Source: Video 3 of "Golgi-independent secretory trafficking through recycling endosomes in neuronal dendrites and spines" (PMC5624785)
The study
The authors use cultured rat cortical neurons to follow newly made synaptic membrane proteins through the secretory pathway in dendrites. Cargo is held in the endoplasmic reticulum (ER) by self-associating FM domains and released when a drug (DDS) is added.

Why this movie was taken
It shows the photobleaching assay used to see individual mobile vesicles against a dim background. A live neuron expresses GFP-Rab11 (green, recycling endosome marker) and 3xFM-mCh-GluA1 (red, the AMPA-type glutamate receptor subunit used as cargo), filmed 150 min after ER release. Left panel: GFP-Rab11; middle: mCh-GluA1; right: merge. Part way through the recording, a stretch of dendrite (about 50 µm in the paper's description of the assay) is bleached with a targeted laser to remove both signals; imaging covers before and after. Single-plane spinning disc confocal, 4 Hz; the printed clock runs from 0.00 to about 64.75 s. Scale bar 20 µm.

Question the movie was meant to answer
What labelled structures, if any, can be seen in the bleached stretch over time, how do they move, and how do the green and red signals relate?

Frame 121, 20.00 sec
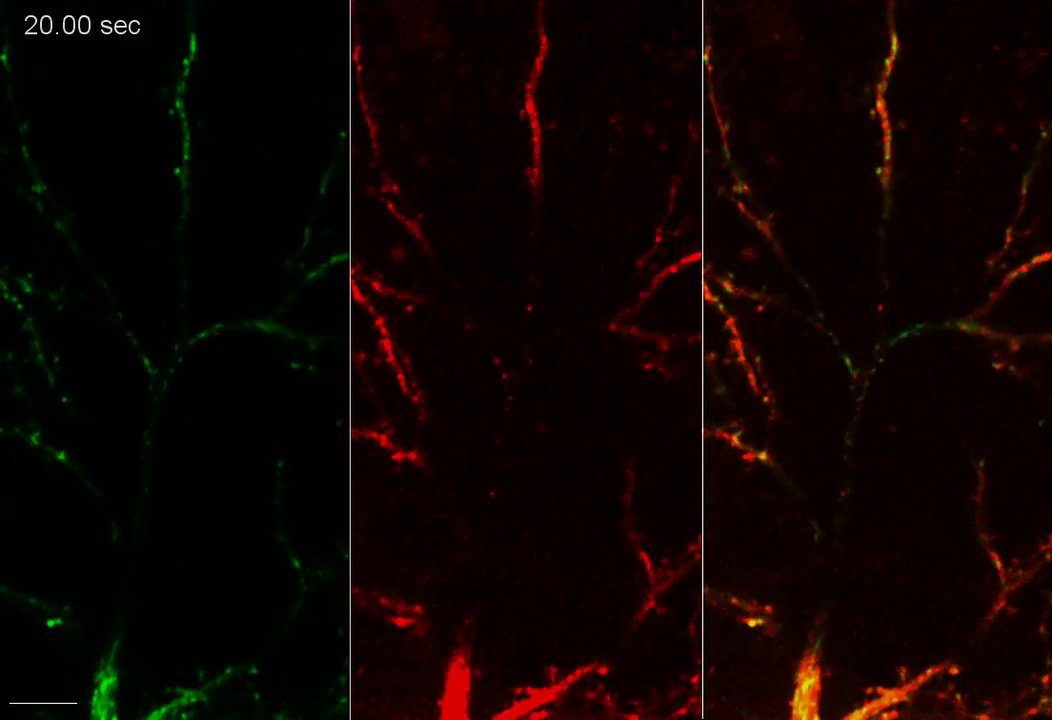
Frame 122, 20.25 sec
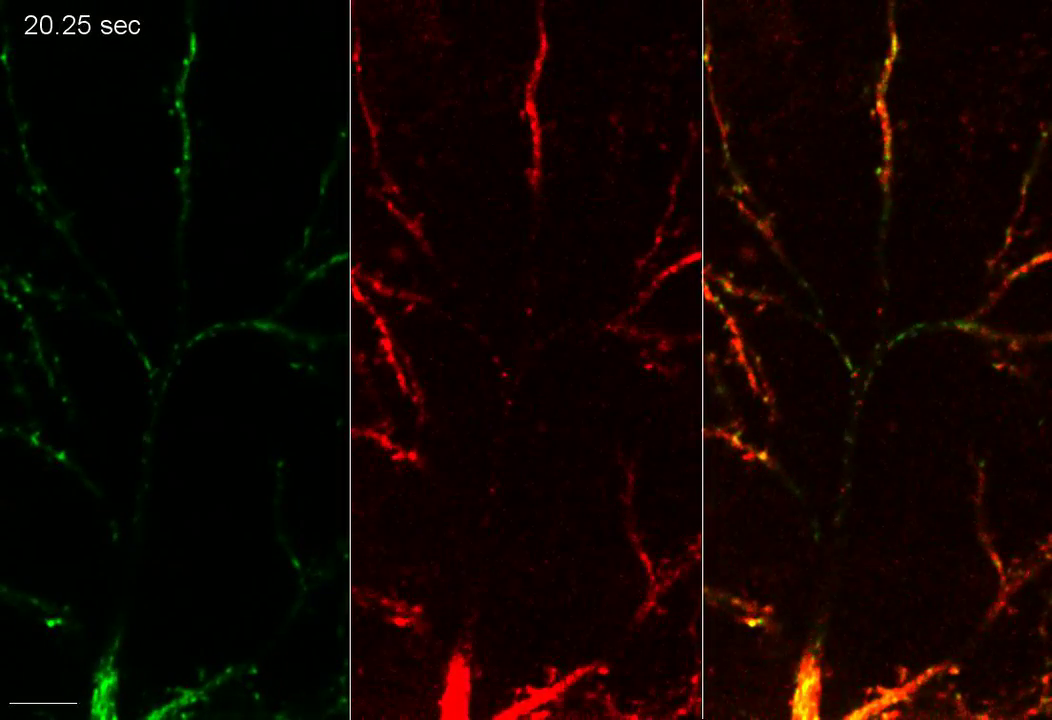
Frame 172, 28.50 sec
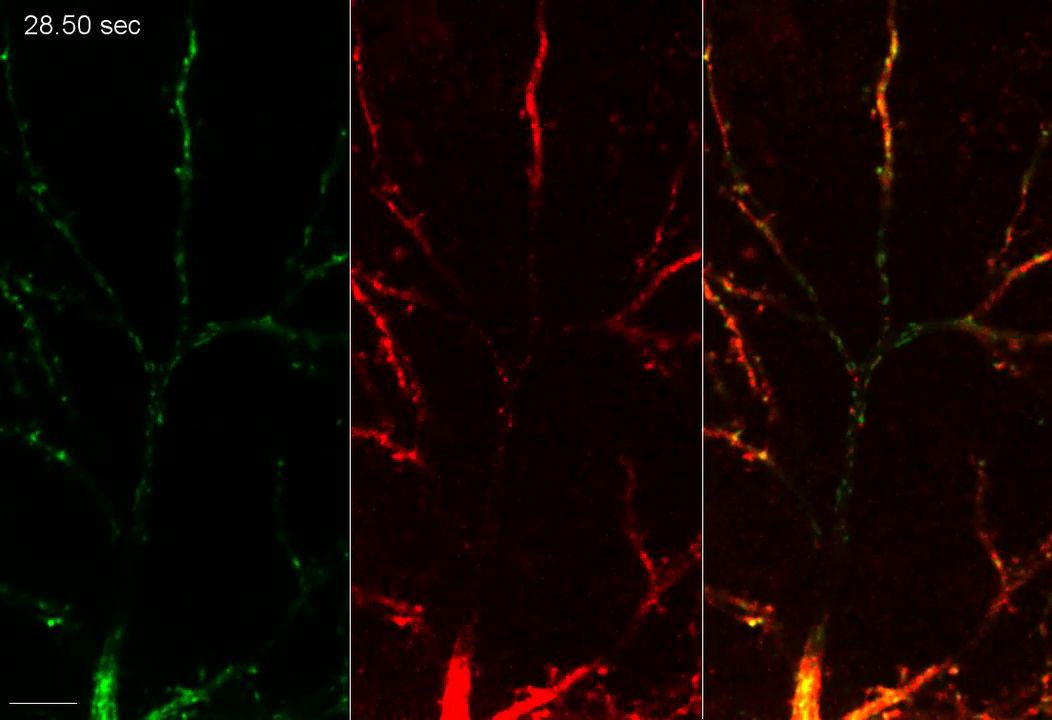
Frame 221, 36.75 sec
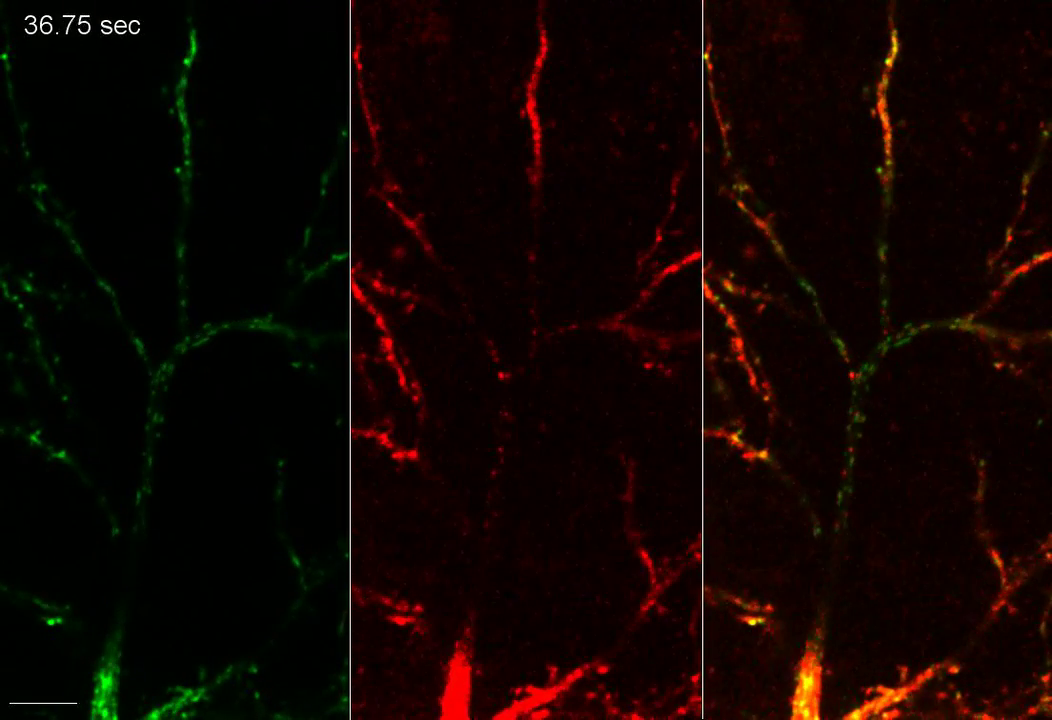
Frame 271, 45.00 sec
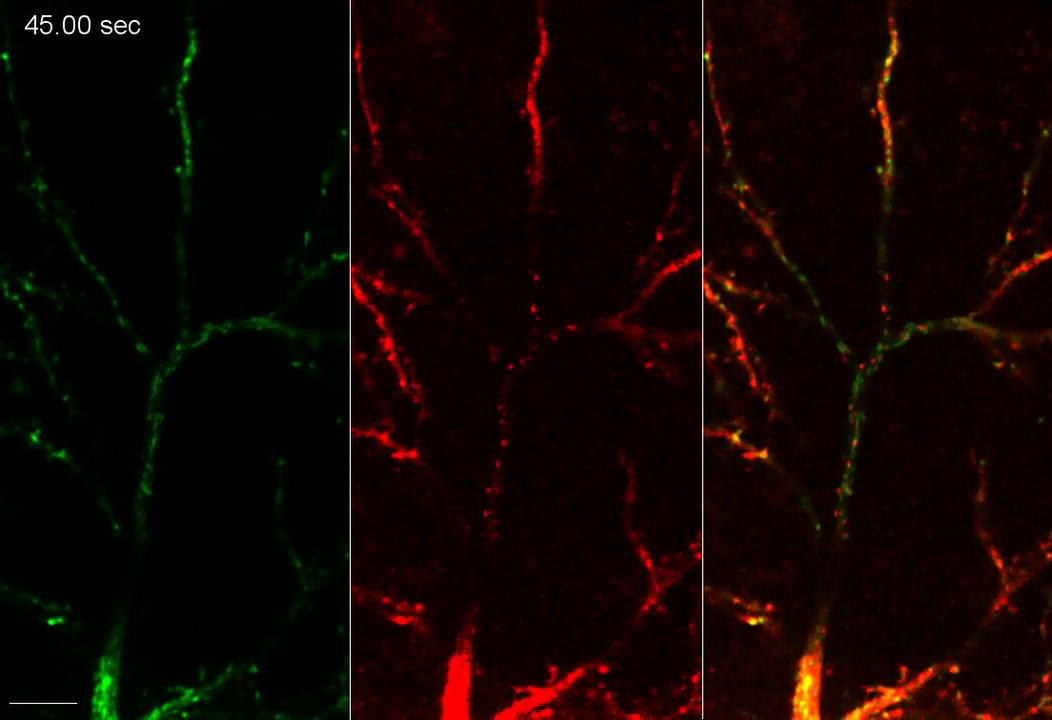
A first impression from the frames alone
GluA1 carriers pass from one daughter branch to another, reversing direction relative to the cell body at the fork. One carrier descends the central branch (from about 17 s) and leaves by the right branch (to about 27.5 s). Another goes from left to central. If the thick trunk is the proximal side, as it appears, every such transfer turns soma-directed travel into outward travel within a junction, often with a stall there. Inference: mixed-polarity microtubules could let the same motor continue onto a track of another branch, or the carrier could switch motors. Either way receptor made or stored in one branch could be shared with a sister branch without returning to the trunk, which the background does not mention.

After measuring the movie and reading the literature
Receptor carriers cross between sister branches at forks
In one neuron, two of the three receptor carriers clearly followed from a side branch through a fork went out along a sister branch instead of continuing into the trunk, and one of them seems to have visited three branches in about 20 seconds.

What could not be tested comes first. These movies cannot show microtubule polarity, motors, delivery of receptor in the second branch, or exit odds over many forks, and the cell body is out of view.

After the bleach, the dark dendrites refill with moving red dots, each a carrier of newly released GluA1. The first reader said some pass from one daughter branch to another at the fork. Two carriers do, in three passages, in one neuron. Of carriers clearly followed from a daughter branch through a fork, two of three took a sister branch; with two uncertain trunk-bound tracks it is two of five.

The "fork" is two: the trunk splits into the left branch and a short stem, which splits into central and right branches. The first carrier comes down the central branch from 17 s, turns within the second fork and leaves by the right branch until 27.5 s. It is found in all 43 frames, and no comparable spot is near it at the turn. It does not stall. The second descends the left branch, rounds the first fork, climbs the stem and central branch, waits, reverses in mid-branch, returns to the second fork and leaves to the right. It merges briefly with a parked spot and passes an equally bright one, so a swap is not excluded; its brightness before and after favours one carrier. The automatic linker found the first passage in nine of nine settings and left-to-central in seven of nine, but never the whole tour. Total cross-branch tracks, trunk traffic included, exceed a time-shifted null: 4-7 against means of 0.2-1.2.

So the transfer is seen; the cause is not. Mixed-polarity microtubules could let one motor run soma-ward in one branch and outward in the next, and a turn without a pause fits. But the second carrier also reverses away from a fork, so a motor or track switch is as likely. The reported stall holds only weakly. Whether the carriers contain Rab11 is undecided.

The paper uses this field (Figure 6B) and the assay (6C-G, 8F) to score co-movement on single segments; the passages and figures I checked do not mention branch exchange. The nearest known result is Rgs4 mRNA granules that reverse at dendritic branch points to move between segments (PMC6639396). What remains new is the cargo and the apparent three-branch tour: a new case of a known kind, from two carriers, with no other forked movie to repeat it.

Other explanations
1. Different carriers swap at the fork. For: spots are dense after 36 s; B merges with a parked spot and passes an equally bright one. Against: A has no similar spot near it at the turn; the time-shifted null gives fewer transfers. A under 2%; some part of B about 15%.
2. Central and right branches are one dendrite crossing over. For: projection in one plane. Against: outlines join; B goes left-stem-central; RT1 goes right-stem-trunk. About 4%.
3. The trunk is not proximal. For: soma out of view. Against: calibre rises downward here and in Fig 6B. About 5%. The branch transfer would stand, the reversal relative to the soma would not.
4. The bleach caused the turning. For: everything tracked follows a strong bleach and no unbleached case can be tracked. Against: carriers go both ways on all branches. Could alter exit odds; about 5% as main cause.
5. Chance choice among tracks rather than regulated sharing. Not excluded and likeliest: 80%.

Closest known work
Nearest: PMC6639396 (Bauer et al. 2019; opened at keyword passages): "mRNA granules that reversed direction at dendritic branch points to move between different segments (Supplementary Movie 7)", taken as support for the sushi-belt model. Same: cargo changes branch with reversal at a dendritic fork. Left as new: the cargo (newly released GluA1 carriers), and one carrier apparently touring three branches.
PMC5201421 (opened at passages): sushi-belt model for branched morphology. Same: transport across branch points. Different: model only.
PMC11234195 (opened at passages): synaptic-vesicle precursors turning at a C. elegans axon branch point. Same: fork choice scored. Different: axon, mainly anterograde cargo.
PMC10035078 (abstract opening only): dynein moves late endosomes both ways in dendrites. Same: possible mechanism. Different: no forks in the abstract.
PMC11326776 and PMC10118384 (GluA1 vesicle transport; searched for branch and junction): no relevant passage on forks.

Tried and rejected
Rab11 content is undecided: green at A is 7.6-7.9 against a time-shifted null of 6.2 (sd 1.0, max 8.6), with no matching green line; B is 19.5 against 14.7 (sd 2.3, max 18.3), but no single section of B exceeds its null. RT1 and RT2 do not either, so the test has no positive control.
The first seeded track of A failed because the step limit was too small; it was repeated with 8 px.
RT2 (right to trunk, u76-u121) is found by the linker but its seeded track wandered at the fork. Left-to-trunk passes through the parked spot. Central-to-trunk appears only in some settings. None is counted as proven, so exit odds cannot be estimated.
A common stall at the fork was rejected.
Speeds are given in pixels because scale bar and stated bleach length disagree.

